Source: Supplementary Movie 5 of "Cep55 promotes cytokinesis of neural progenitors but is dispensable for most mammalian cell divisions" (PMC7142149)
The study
In cultured human cell lines, Cep55 is known to bring the ESCRT membrane-cutting machinery to the midbody, at the centre of the thin bridge that links two daughter cells at the end of division. The authors made Cep55-knockout mice and test what Cep55 does in different tissues and in cells cultured from them.

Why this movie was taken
It is the knockout half of a pair, the other being a movie of wild-type cells. The cells are primary fibroblasts grown from mouse tail tips, genotype Cep55-/-, on a culture dish. It is a single phase contrast view with no fluorescent marker, so grey levels do not report any protein. An arrow added by the authors marks a feature they wish to point out. The printed clock runs from -20 to 90 min over 12 frames, so about 10 min apart if evenly spaced; what time zero marks is not stated. Scale bar 20 µm.

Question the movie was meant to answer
How does cell division proceed, and how does it end, in a fibroblast without Cep55?

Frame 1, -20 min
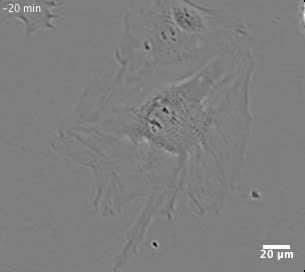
The large fibroblast at the centre is still in interphase or only just approaching mitosis. It remains flat and strongly attached, spread over more than 100 µm with thin lamellae and long tapering processes. Its nuclear region still holds compact dark bodies, most likely nucleoli, which normally disassemble as the nuclear envelope breaks down, so a spindle has probably not yet formed. The granular zone around them is probably organelle-rich cytoplasm, the thickest part of the cell. Phase contrast shows thickness and density, so the nuclear outline is uncertain, and I can't tell whether the cell has one nucleus or more.

To divide, such a cell normally loosens its adhesions, rounds up, aligns and separates its chromosomes, and then constricts an actomyosin ring at its equator. The ring closes onto the spindle midzone, leaving an intercellular bridge with the midbody at its centre. In human cell lines, Cep55 at the midbody recruits ALIX and TSG101, which bring in the ESCRT-III filaments that cut the bridge. Without Cep55, rounding and furrowing should be largely intact. The test is the last step: whether the bridge is cut on time, persists, or regresses into a binucleate cell, or whether mouse fibroblasts have another route to abscission.

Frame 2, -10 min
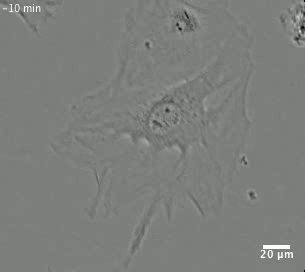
The central fibroblast has not yet entered open mitosis. Its nucleus now stands out as a single oval about 22 µm across, with a continuous rim and the same two compact nucleoli in nearly the same places. This settles the earlier doubt, since only one nucleus is visible. It also means that the envelope is probably intact, although phase contrast cannot exclude early prophase, when chromatin condenses before the nucleoli disperse.

The cytoplasm may be starting to pull inward. The thick lower margin of the cell body has become scalloped, with bright notches between anchored strands, and the long process below has narrowed and thickened. This is what cortical actomyosin tension would produce against adhesions that still hold, perhaps an early step towards rounding. Ordinary fibroblast remodelling would look similar, and the outer lamella has barely moved. Nothing here tests Cep55 yet, because its known role comes at the bridge.

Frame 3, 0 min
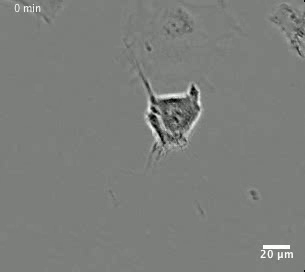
The fibroblast has pulled itself in, almost certainly the start of mitotic rounding. In about 10 min it has gone from a sheet over 100 µm across to a thick body roughly 37 µm wide, edged by a bright phase halo that reports its new height. In other adherent cells, Cdk1 activity disassembles most focal adhesions while RhoA-driven actomyosin stiffens the cortex, and that probably happens here. The straight, taut edges between corners show tension pulling against remaining anchors. A tuft of retraction fibres, one long process and faint remnants near former adhesion sites mark where it was attached.

This supports reading the earlier scalloping as the beginning of retraction. The oval nuclear rim is no longer distinct, but a few dark bodies remain inside; they could be nucleoli or condensing chromatin, so envelope breakdown is unproven. Stress-induced retraction is possible, though there is no blebbing. If this is mitotic entry, it is proceeding without Cep55, as expected.

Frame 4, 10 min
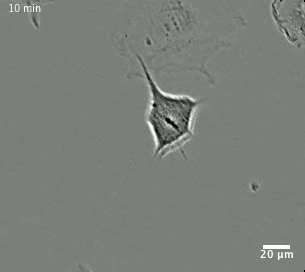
The fibroblast has reached metaphase or is very close to it. Its chromosomes now lie in a single dense bar about 13 µm long and 2–3 µm thick, almost certainly the metaphase plate seen edge-on. The envelope has therefore broken down, and a bipolar spindle has captured the chromosomes and moved them to its equator. The spindle itself isn't visible: the narrow pale bands hugging both faces of the plate could be organelle-poor half-spindles, but a phase halo around dense chromatin would look the same. The plate makes simple stress retraction an inadequate explanation for the earlier shape change.

Rounding remains incomplete: the cortex is taut and polygonal, with a long process and fine retraction fibres still anchored. The spindle axis, inferred as perpendicular to the plate, points roughly towards two opposite corners. In HeLa cells, retraction fibres help orient the spindle (PMC4169662), so these anchors may do the same here.

Congression within about 10–20 min suggests that spindle assembly works without Cep55. The sister chromatids have not visibly separated, so the bridge stage is still to come.

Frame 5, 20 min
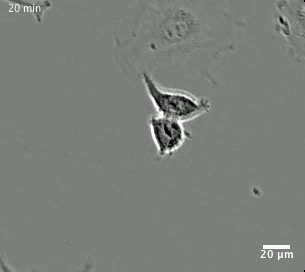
The fibroblast has gone through anaphase and is well into cytokinesis, all within about 10 min. The single metaphase plate is gone. The lower daughter now holds a dense bar about 10 µm long, almost certainly one chromatid set, while the fainter dark streak in the upper daughter is probably its sister, roughly 20 µm away. The cleavage furrow has pinched an equator about 35 µm wide down to a short, pale neck. The signal probably came from spindle midzone microtubules, through centralspindlin, Ect2 and RhoA, which assembles the contractile actomyosin ring.

The two corners that the inferred spindle axis pointed towards have gone to different daughters, supporting that reading. Small blebs at the upper daughter's outer corner fit polar blebbing, which in other cells vents pressure during furrowing.

Furrowing therefore works without Cep55. The neck's halo hides whether ingression is complete, and no mature bridge or midbody is visible, so abscission remains untested.

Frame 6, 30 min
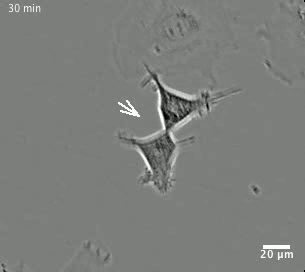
The furrow has all but closed, and the two daughters are now joined only by a dark waist about 2–3 µm across, where the authors' arrow points. The contractile ring has probably compacted the spindle midzone there, but I can't resolve a midbody or a drawn-out bridge. Cytoplasmic continuity is likely but not shown.

Both daughters are also leaving mitosis. The dense chromatid bars are no longer distinct, which fits decondensation and nuclear envelope reassembly, although no nuclear outline is clear yet. As Cdk1 activity falls, cells normally rebuild adhesions and Rac-driven protrusions. Here the lower daughter has lengthened from about 28 to 46 µm and turned paler, so it is flattening, and both carry ruffled outer edges and new thin processes. The upper daughter's earlier "polar blebs" may therefore have been the start of this protrusion.

The daughters' taut, concave sides converge on the waist, suggesting that they pull on it from both sides. Ingression thus needs no Cep55; abscission is now the open question.

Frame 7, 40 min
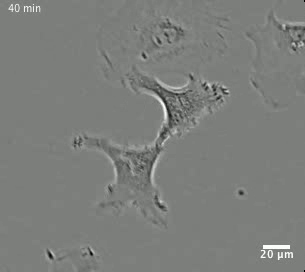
The two daughters are crawling apart and have stretched the short waist into a connecting strand about 15 µm long. Their bodies are now roughly 65 µm apart, up from about 40 µm, and after allowing for field drift each has moved roughly 13–19 µm. Each is leading with its outer side: the lower daughter has spread a thin, pale lamella away from the division site, and the upper has broadened into a ruffled front. Rac-driven actin assembly and new adhesions probably power this spreading, while the smooth concave edges between anchored corners fit actomyosin tension. Early G1 re-spreading therefore proceeds without Cep55.

The strand is uneven and about 3–6 µm wide, thicker than the waist looked before. The extra width is probably cytoplasm in the daughters' drawn-out ends, so the true bridge may be only a short part of it. Furrow regression could also widen it, but the bodies are separating rather than merging. A dark swelling near the upper daughter can't be called a midbody. The daughters still look joined, with no cut visible, and ten minutes of connection is too short to show an abscission delay.

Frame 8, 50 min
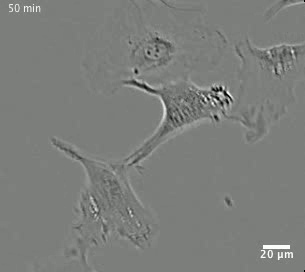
The daughters are migrating apart while still apparently tethered, and the upper one is drawing its rear into a tail about 40 µm long. The field has drifted, but the neighbouring cells and debris show that each daughter itself crawled roughly 15 µm in opposite directions, putting their bodies about 95 µm apart. The upper daughter has a heavily ruffled front, while the lower has flattened further into a broad, pale sheet. Both probably gain traction through new adhesions and actin-driven protrusion.

The tail is several µm wide and tapers towards the lower daughter, so most of it is cytoplasm rather than intercellular bridge. This supports the earlier guess about the thick strand and makes furrow regression still less likely. The true bridge probably lies at its tip, where the dark tail edges end against the lower daughter's margin. No gap is visible, but cytoplasmic continuity isn't either: the bridge could be intact, hidden by overlap or already cut. Without Cep55, traction is probably stretching the connection; whether ESCRT or mechanical force will sever it remains unknown.

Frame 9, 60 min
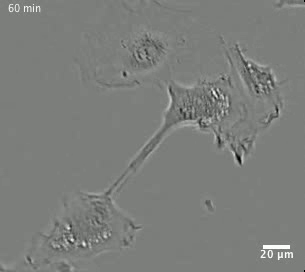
The daughters are still mechanically joined and are stretching the connection hard as they crawl apart. After allowing for field drift, each has advanced roughly 15–20 µm, leaving their bodies about 125 µm apart. Both have withdrawn the long side processes they carried at 50 min, probably as old adhesions released and each cell polarised away from its sister.

The connection has straightened and lengthened to about 65 µm, and the lower daughter's margin is drawn to a corner where it attaches. This shows tension and makes an already completed cut less likely, though a retraction fibre could also bear load. A broad, tapering tail from the upper daughter gives way about halfway to a thinner segment some 25 µm long, with a small dark spot near the step. The bridge and midbody may lie here, but neither is resolved.

Furrow regression now looks very unlikely. About 40 min after furrowing was first seen, persistence alone doesn't prove that losing Cep55 delays abscission.

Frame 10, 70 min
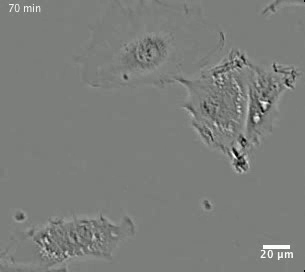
The daughters have separated: the connection that spanned about 65 µm at 60 min is gone, leaving roughly 90 µm of bare dish between them. The upper daughter has retracted its whole tail into a blunt rear margin, and the lower daughter's pulled-out corner has flattened back about 15 µm. Loss of a tensed link would let elastic recoil and actomyosin contraction draw both ends in, so this supports the earlier reading of tension. Both cells remain spread and granular, without collapse or blebbing, so any membrane wound must have resealed.

Separation thus came 40–50 min after furrowing was first seen, without Cep55. The wild-type companion movie also first shows a furrow at 20 min and parted daughters at 70 min, so this pair gives no sign of a delay at this 10 min sampling. ESCRT-III recruited by another route could have cut the bridge, or traction could have torn it, as migration does in human fibroblasts whose midbody has dispersed (PMC5823655). The cut fell between frames, and no midbody remnant is identifiable.

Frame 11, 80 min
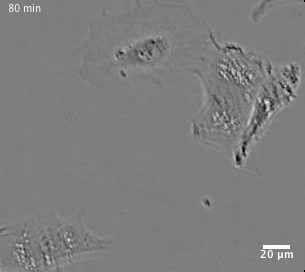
The daughters remain separate and are behaving as independent G1 fibroblasts, so the separation at 60–70 min was lasting. With field drift only a few µm, the lower daughter's granular cell body has crawled roughly 15–20 µm further from its sister. Its side facing the division site has changed from a ragged margin into a tapered rear, which fits front-rear polarity with myosin-driven retraction behind.

The upper daughter is most likely the broader of the two touching cells, the one facing the division site. The narrower one is the neighbour that met it around 50–60 min, because its pointed rear has stayed at the same place since then. The daughter has flattened, its granules gathering into two clusters on either side of a zone with a nucleolus-like dark body, probably its nucleus. Its margin now forms a smooth arc about 40 µm across between anchored corners, as cortical tension would produce. The neighbour has contracted and trails a thin tail. The ridge between them is a border between unrelated cells, not a bridge.

The nuclei are still poorly resolved, so one nucleus per daughter is inferred mainly from their separation. Neither cell shows obvious damage, but that can't distinguish ESCRT-driven cutting from a tear that resealed.

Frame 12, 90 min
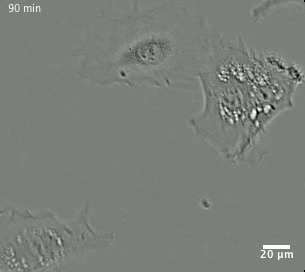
The daughters stay apart to the end of the movie, with bare dish between them and no link re-forming. The lower daughter is still spreading: its granular body has moved only about 5–8 µm farther away, its tapered rear has stayed anchored, and it has pushed out a thin side process and a wider lamella.

The neighbour touching the upper daughter has flattened again, its dark tail thinning and a ruffled edge appearing on its outer side. The ridge between them has gone, and their granules form one ring-like field. They have probably overlapped. Two possible nuclear regions lie within it, which fits one nucleus in each cell, but the membranes aren't resolved, so fusion can't be excluded. The largest bright granules lie on the neighbour's side, where similar ones were already present at 70 min, so they probably belong to that cell rather than to the daughter. They may be macropinosomes or vacuoles, though a focus shift would also brighten them.

This Cep55-/- fibroblast therefore completed division with lasting separation 40–50 min after furrowing was first seen. Cep55 was dispensable here, with no delay against the single wild-type companion, but one cell per genotype shows neither the cutting mechanism nor the usual timing.

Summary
A fibroblast divides by rounding up, segregating its chromosomes on a spindle, furrowing with an actomyosin ring and cutting the remaining bridge. This Cep55-/- cell was flat with one nucleus at -10 min, partly rounded at 0 min, and had an edge-on metaphase plate at 10 min. By 20 min it had passed anaphase and was deeply furrowed, and by 30 min the daughters were joined only by a narrow waist, marked by the authors' arrow. They then re-spread and crawled apart, their bodies about 40 µm apart at 30 min and 120 µm at 60 min. The connection stretched to about 15 µm at 40 min and 65 µm at 60 min, mostly as a cytoplasmic tail drawn from the upper daughter. Its straightness and the pulled-out corner of the lower daughter indicate tension. By 70 min the connection had gone and both ends had recoiled. The daughters remained apart to 90 min, spreading independently; the upper one came to overlap an unrelated neighbour. The molecules behind these steps are inferred from other cells, because nothing was labelled.

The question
Division proceeds through every visible stage and ends in lasting separation, so this fibroblast did not need Cep55 to divide. The furrow did not regress, although poorly resolved nuclei leave the nuclear count in each daughter inferred. Separation came 40–50 min after the furrow was first seen. The wild-type companion gives the same interval: furrowed at 20 min, joined by a stretched connection at 60 min, apart at 70 min. Its chromatids had already separated at 10 min, when the knockout cell was in metaphase, so there is no sign of a delay without Cep55. This is one cell per genotype at 10 min sampling. The mechanism is not answered: the midbody was not resolved and the cut fell between frames. Other work makes an ESCRT-independent route plausible. A review reports that most wild-type mouse fibroblast bridges (66%) lack detectable ALIX, TSG101 and ESCRT-III, and that fibroblasts depleted of ESCRT-III components can divide; it raises mechanical rupture by migration as possible but untested (PMC9730121).

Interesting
First, the daughters crawled in opposite directions and loaded the connection before it parted, as the wild-type daughters also did. Traction might tear the bridge: human fibroblasts that have lost their midbody proteins in suspension separate this way after replating, more often on stiff than on soft matrix (PMC5823655). In HeLa cells, however, bridge tension delays abscission (PMC9730121). The tension here is fairly certain, its causal role a guess. Soft or sparse substrates, with live ESCRT-III imaging in both genotypes, would test it.

Second, this cell divided without fully rounding, whereas the wild-type cell became a smooth, haloed oval. Two opposite anchored corners, near the inferred spindle axis, went to different daughters. Retained adhesions may orient the spindle and pre-set the directions of escape. The geometry is moderately certain, the link weak, and the rounding difference can't be assigned to Cep55 from single cells. Micropatterned adhesion with spindle and integrin markers would test it.

Third, bright granules became prominent in both daughters by 50–60 min. They could be macropinosomes or vacuoles forming as daughters re-spread. They don't need the loss of Cep55, because wild-type daughters acquire them too, and they aren't exclusive to dividing cells, because the neighbour carried the largest ones at 70 min. Focus could also contribute. Confidence is low; fluorescent dextran with an endolysosomal dye would tell.

